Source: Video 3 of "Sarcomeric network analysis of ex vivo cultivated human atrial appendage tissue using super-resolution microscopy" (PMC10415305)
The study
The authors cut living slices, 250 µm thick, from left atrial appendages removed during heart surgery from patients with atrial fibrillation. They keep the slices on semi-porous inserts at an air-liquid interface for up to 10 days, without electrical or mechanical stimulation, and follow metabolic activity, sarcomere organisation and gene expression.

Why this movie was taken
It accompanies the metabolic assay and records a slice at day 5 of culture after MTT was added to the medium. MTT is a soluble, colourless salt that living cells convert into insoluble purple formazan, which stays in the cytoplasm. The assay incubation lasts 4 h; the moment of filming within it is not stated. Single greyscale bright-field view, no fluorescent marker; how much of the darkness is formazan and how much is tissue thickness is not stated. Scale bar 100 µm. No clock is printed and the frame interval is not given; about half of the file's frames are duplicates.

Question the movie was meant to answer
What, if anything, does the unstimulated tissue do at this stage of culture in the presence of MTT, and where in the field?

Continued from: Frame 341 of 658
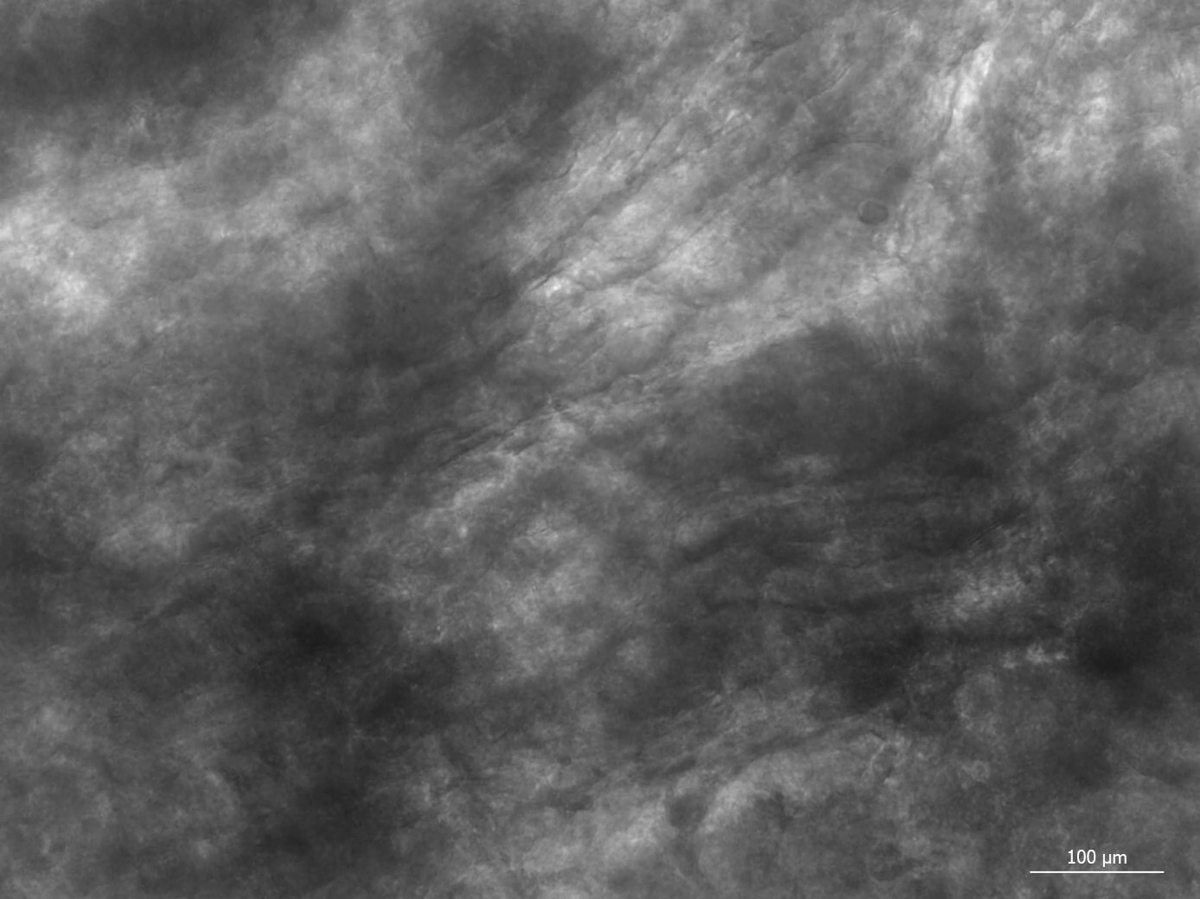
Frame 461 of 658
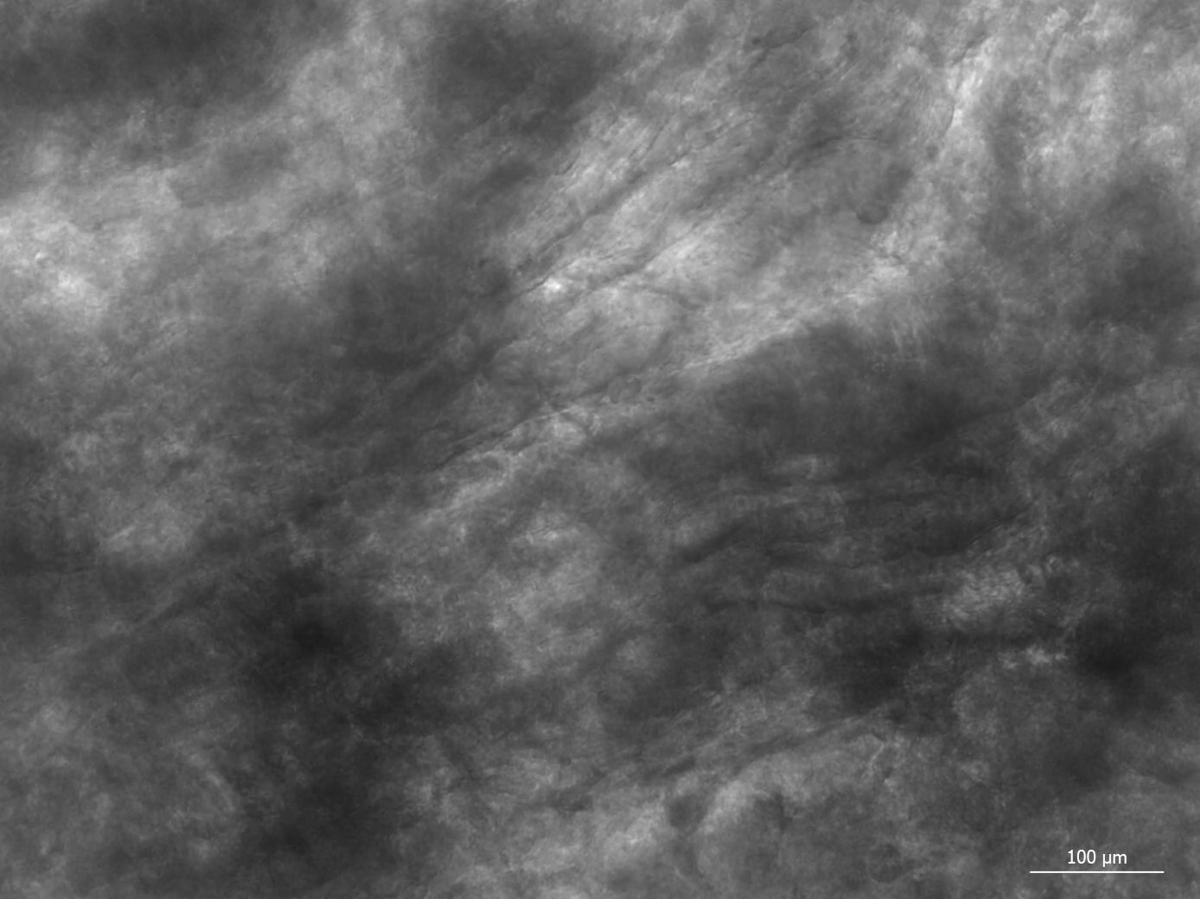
Atrial myocytes are still contracting and relaxing without pacing, and the slice's overall behaviour is unchanged after about six more cycles. In the latest one, the oval body regains its outline, holds it for several frames, then blurs back towards a smudge in almost the same place. The bright point at the lower end of the strand bundle fades while the oval is still clear, and a brighter patch beside it then flares as the oval blurs, so these sites do not change in step. That could reflect activation spreading through coupled muscle, but structures at different depths would also cross focus at different moments, so it does not establish conduction.

The strands keep their course, the lower tissue goes on rocking by 1 to 1.5 µm, and no lasting shortening has built up. Calcium reuptake and ATP supply are therefore probably still sufficient for relaxation. The view has dimmed by about 3% since the start, too evenly to map formazan; any toxic effect of MTT or formazan has not visibly stopped contraction during this recording.

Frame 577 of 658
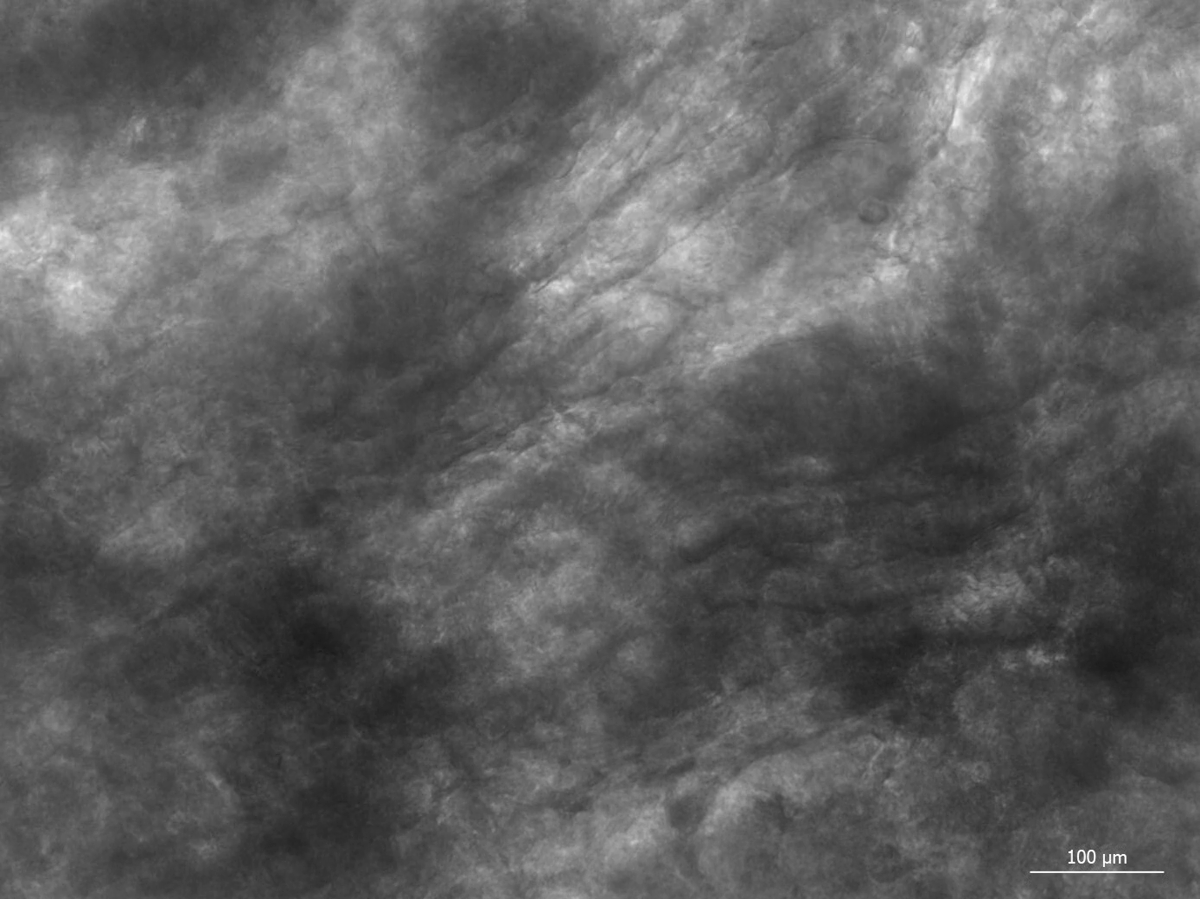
Spontaneous contraction and relaxation continue, and the slice's behaviour is essentially unchanged after about six more cycles. The far-side tissue changes strongly in this cycle: a small bright fleck dims partway through, returns, then blurs into a faint streak, while the fine dark texture beneath it smooths out in the second half. The larger bright patch beside them shifts only slightly, so this tissue is probably moving mainly through depth, and whether its own myocytes are active or being pulled remains open. Its texture does not end quite as it began, so beats are not identical or perfectly regular.

The strands keep their course, and the lower tissue and denser muscle swing by 1 to 2 µm, at least as far as before, so contraction has not weakened. No contracture has developed. MTT reduction draws electrons from NADH and NADPH, some of which could otherwise support ATP production. Here that drain, if substantial, has not visibly stopped the cross-bridge cycling and calcium reuptake that repeated beating probably requires.

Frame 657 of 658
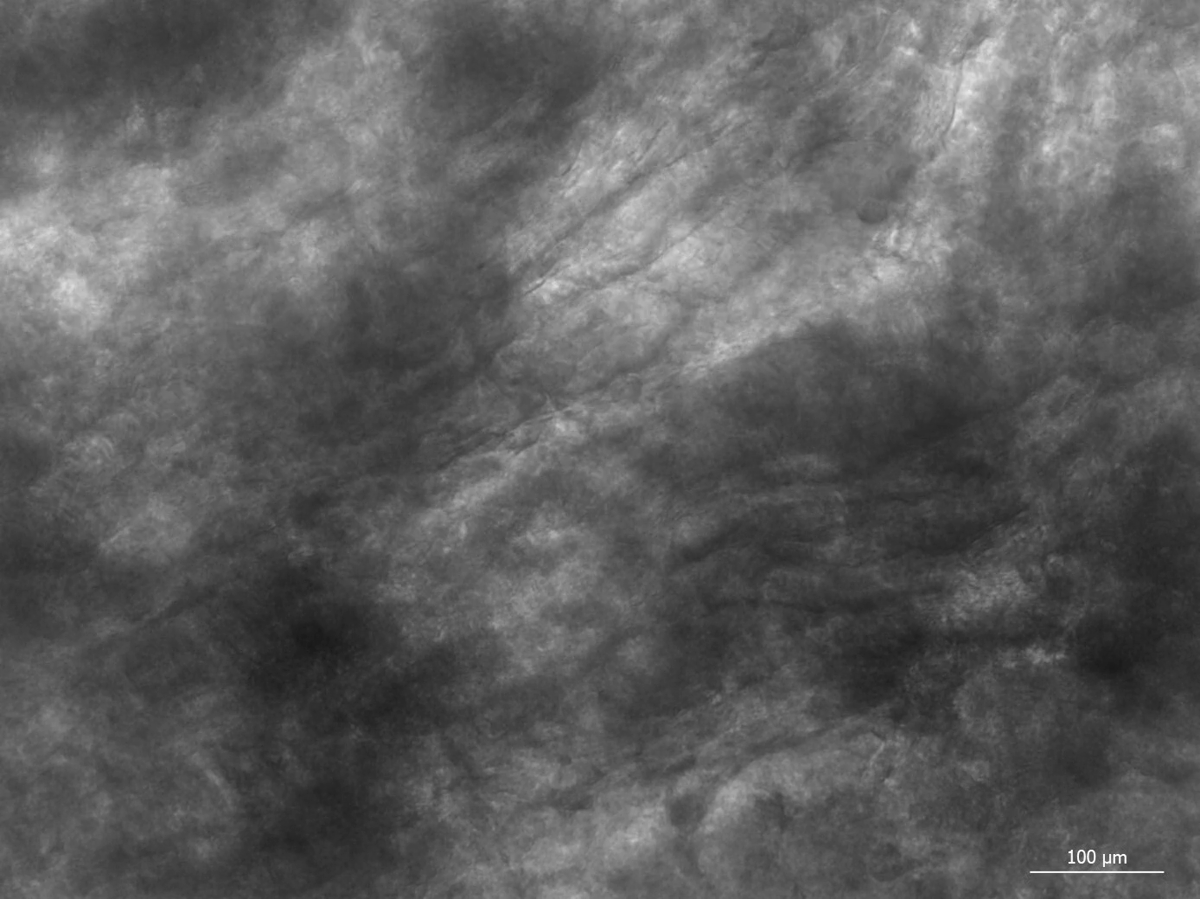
The atrial myocytes are still contracting and relaxing without pacing as the recording ends, so spontaneous activity persists throughout this filmed part of MTT exposure. In the last stretch the oval body beside the strands loses its outline, stays a smudge while the arched line above it sharpens, regains its outline, then loses it again. Both losses happen within a couple of frames, a quick, recurring change that fits cyclic contraction better than drift. Focus alone cannot say whether that step is shortening or release, and without a frame interval the cycle of about 18 frames cannot be turned into a beat rate.

The strands keep their course, the lower tissue still swings by 1 to 1.5 µm, and no contracture has developed; position has crept by only about a micrometre since the start. The view is now almost 5% dimmer, in light and dark areas alike, so this is not a formazan map. Day-5 tissue here probably retains excitability, calcium cycling and enough ATP for relaxation. Movement is strongest in the light strands and the pale tissue beside the oval but reaches every part of the view; the pacemaking source, and which tissue is merely pulled, remain unresolved.

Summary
Atrial muscle normally contracts when a signal spreading through gap junctions triggers calcium release, and it needs ATP both to detach cross-bridges and to pump calcium back. This unpaced day-5 slice moved from start to finish, most simply because some myocytes excited themselves. The first excursion carried the lower tissue away from the strands by frame 9, partly back by frame 15 and home by frame 19, while the light strands and far side ended in a new configuration. Cycles then continued to frame 657. The oval body beside the strands sharpened about 36 times, once every 18 frames on average, though single intervals ranged from 8 to 34. All parts of the view share this preferred but uneven cycle. Motion was strongest in the light strands and the pale tissue beside the oval; the lower tissue moved less, by about 1 to 2 µm, as a nearly intact sheet. No lasting shortening developed, so calcium reuptake and ATP supply were probably adequate. The view dimmed by almost 5%, nearly evenly. Much of the strand change is tissue passing through focus, so shortening was not measured. Elapsed time and beat rate are unknown.

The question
The movie answers it largely. The tissue moves repeatedly without stimulation in the presence of MTT, everywhere in the view but most in the light strands, the tissue beside them and their far side. Frames 1–19 show one out-and-back movement of the lower tissue, and frames 127–657 show that cycling persists without weakening. Spontaneous contraction is the best explanation, because regions that recur at a similar rate but move in different directions fit fluid disturbance, stage drift or formazan build-up poorly. The companion movies, of slices without pacing or stated MTT at days 0 and 3, also contract, with cycles of about nine recorded frames; here the cycle is about nine distinct frames. MTT is therefore not needed to provoke beating. Most tissue in those two views is nearly still, but different fields and days cannot show whether MTT, culture time or the choice of view made motion wider here. The movie does not identify the active cells, the pacemaking source or the rate. Nor is darkness a viability map: the day-3 view also dims, so lamp or camera drift may explain much of it.

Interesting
First, the beat has a preferred cycle but is irregular, and the strands rarely return to the same configuration one cycle later. Several sources, incomplete coupling, or calcium leak in fibrillation-remodelled muscle could explain this. Confidence in the cycle is good, in its cause low. Other atrial slices also contracted spontaneously before pacing, suggesting automaticity or triggered activity [PMC9985600]. Voltage and calcium imaging with true timestamps, with and without ryanodine-receptor stabilisation, would test it.

Second, two mechanical domains lie side by side. The lower tissue moves together over hundreds of micrometres, whereas neighbouring parts of the strands and far side soon lose step, with no fixed timing to the lower sheet. Stiff scar or dense muscle could carry one pull across the lower tissue, while loosely coupled bundles act separately above; motion through focus also makes the strands look less coherent. Confidence is moderate for the difference and low for its cause. Pacing both regions, then staining for connexin 43, collagen and viability, would separate these.

Third, around frame 461 the oval body and the bright point at the lower end of the strand bundle changed out of step. This could mean slow conduction, but different depths are equally plausible, so confidence is low. Fast volumetric imaging alongside voltage mapping could decide.

